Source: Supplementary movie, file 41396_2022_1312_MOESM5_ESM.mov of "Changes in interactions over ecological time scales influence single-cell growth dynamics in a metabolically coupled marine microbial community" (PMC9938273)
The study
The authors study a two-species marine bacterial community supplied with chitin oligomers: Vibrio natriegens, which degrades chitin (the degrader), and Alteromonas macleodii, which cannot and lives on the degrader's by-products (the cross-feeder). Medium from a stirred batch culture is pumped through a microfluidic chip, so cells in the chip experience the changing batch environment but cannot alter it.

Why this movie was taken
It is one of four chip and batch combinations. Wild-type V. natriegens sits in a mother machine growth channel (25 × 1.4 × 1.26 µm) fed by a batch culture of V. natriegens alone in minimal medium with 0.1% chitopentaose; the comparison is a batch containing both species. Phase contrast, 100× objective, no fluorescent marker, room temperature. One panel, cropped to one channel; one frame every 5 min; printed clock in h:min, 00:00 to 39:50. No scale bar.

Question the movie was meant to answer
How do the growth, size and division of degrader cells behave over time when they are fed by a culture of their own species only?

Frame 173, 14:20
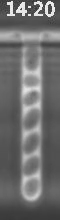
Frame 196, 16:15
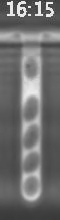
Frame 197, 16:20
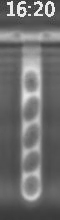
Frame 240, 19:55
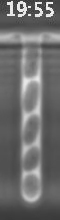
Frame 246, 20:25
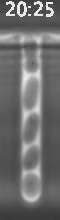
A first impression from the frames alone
Cells enlarge for eight hours without a confirmed division and exceed earlier faster-growing cells. Seen: no completed division between about 13:30 and 21:35 while every retained cell enlarges. At 20:25 the mouthward cells are clearly longer than the cells of 08:55, which grew faster. Known: in steady state many bacteria are smaller when growing more slowly. Inference: division readiness is set here by something other than current growth rate, such as a changing nutrient, replication delay, nucleotide or envelope limitation, or storage. Growth may continue on a carbon source that does not support timely division.

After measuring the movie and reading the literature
Slow-growing Vibrio cells enlarge but divide late
In one channel, four of four Vibrio natriegens cells that kept growing very slowly on used medium took 12 to 16 hours to divide and grew 2.3- to 2.8-fold first, more than any of the 17 cycles compared with them; why they did so was not tested.

What cannot be tested here comes first: there are no division-protein or DNA markers and only one mono-culture channel, so the cause is unknown and the count is four related cells.

Vibrio natriegens fed by its own culture grows fast, then slowly, then again in a second phase. In this channel no division completes between about 13:20 and 20:45-21:05, while growth goes on. The stated end of 21:35 is too late, and one of the five cells is lost near 20:30. All four cells that remain enlarge, from 173-220 to 238-350 px², and their daughters conserve the area, so this is growth rather than tilting.

The gap lies within one long cycle. The four were born small at 7.4-8.4 h and divided at 20.75-23.75 h. The comparison with 08:55 is unfair because those cells are newborns. Measured over the cycle, four of four grew 2.3- to 2.8-fold, against 1.2-1.95 in ten preceding cycles and 1.7-2.2 in seven later ones. At division they were larger in area (297-384) than the generation dividing at 6.5-8.3 h (232-273), but not larger than all fast early cells, and not clearly longer than preceding cells (p 0.09).

Several measurements weaken a strong reading. Doubling at 0.06 /h takes 12 h, so a synchronous cohort alone explains most of the gap. Per added area about three divisions were expected and none occurred, which is borderline. Growth rose clearly before division in only one of four cells and fell in one. After a second lull at 28-32 h it rose in four of five, but only one of those five overshot doubling. One cell divided at 12.75 h while growing slowly. The co-culture movie does not clearly repeat the effect: division area there falls with growth rate, and inner cells stop undivided.

The most likely account is size control out of steady state: early divisions during the decline leave small cells, and division then lags biomass, so one cycle overshoots. That pattern of reduced then overshooting added size is described for nutrient shifts in E. coli, and growth without division on poor feed is tied there to FtsZ balance; steady slow growth gives smaller cells. The source paper plots growth rate and explains the second phase by by-product re-uptake, with a replicate of the same timing, and shows position effects, but I found no division sizes or intervals. I regard this as a new case of a known kind, of modest interest; measuring division size in the paper's 51 mono-culture channels would settle whether it is general.

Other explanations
1. Ordinary slow cycle in a synchronous cohort (about 33%). Newborns growing at about 0.06 /h need about 12 h to double, and all four were born within 1 h. For: it accounts for most of the gap length; zero divisions per added area is borderline; the next generation is near 2-fold; length at division is not clearly different. Against: 4 of 4 grew 2.3-2.8-fold.

2. Replication or chromosome-segregation delay (about 10%). No DNA marker, so neither supported nor excluded.

3. Swelling or storage (about 4%). For: widths rise about 5-9%, and the length excess over earlier cycles is not significant (p 0.09). Against: within the gap growth is mostly in length, and daughters keep the area.

4. Segmentation, focus or reorientation artefact (about 3%). Against: area used; daughter/mother 1.02-1.06 in these four; negligible position bias of area. Caution: early divisions give daughter/mother 1.03-1.14, so early mother areas may be underestimated by several percent, which would slightly shrink the contrast with earlier cells.

Channel position affects which cell is larger and faster (Figs S7, S11) but not the difference between generations, since the dead-end cell also grew 2.66-fold.

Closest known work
NEAREST: PMC10163005 (opened in passages), model with E. coli data: division is prioritised in a nutrient downshift (added volume falls) and delayed in an upshift (added volume overshoots). Same: low added size as growth falls, then overshoot in the next cycle. Differs: here the overshoot builds up during very slow growth rather than after a clear upshift.

PMC6217170 (opened in passages): starved E. coli on glucose pulses make protein and lengthen without dividing; time to first division is set by FtsZ synthesis against degradation. Same: growth without division on poor feed. Differs: species, feeding, and a molecular test that is absent here.

PMC11137094 (opened in passages): slow-growing E. coli are smaller and sizer-like. Same: departure from the adder. Differs: steady media and smaller cells.

Abstract only: PMC8009875 (size through batch passages), PMC3640066 (single-cell diauxic shift), PMC5938360 (confinement).

Left as new: only the species and setting, four V. natriegens cells in one channel on medium from their own culture. The V. natriegens search returned no single-cell size-control study of this species.

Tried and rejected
First segmentation failed after about 18 h and was fixed.
Rejected: gap to 21:35; five retained cells; comparison with 08:55 newborns; missed divisions at 7-12.5 h; position bias of area.
Withdrawn after the check: that divisions are mostly released by acceleration (clear rise in 1 of 4; 4 of 5 after the second lull), and that the second lull repeats the overshoot (1 of 5).
Not supported: a clear length difference at division from preceding cycles (p 0.09); a firm statistical absence of divisions per added area.
A constant increment (adder) does not fit across this movie (185-246 in the gap cycles, 50-133 before, 107-192 after), and neither does one fixed size threshold, but the medium changes throughout, so neither model is tested in its own terms.
Co-culture records include two or three segmentation errors, so that correlation is indicative only.

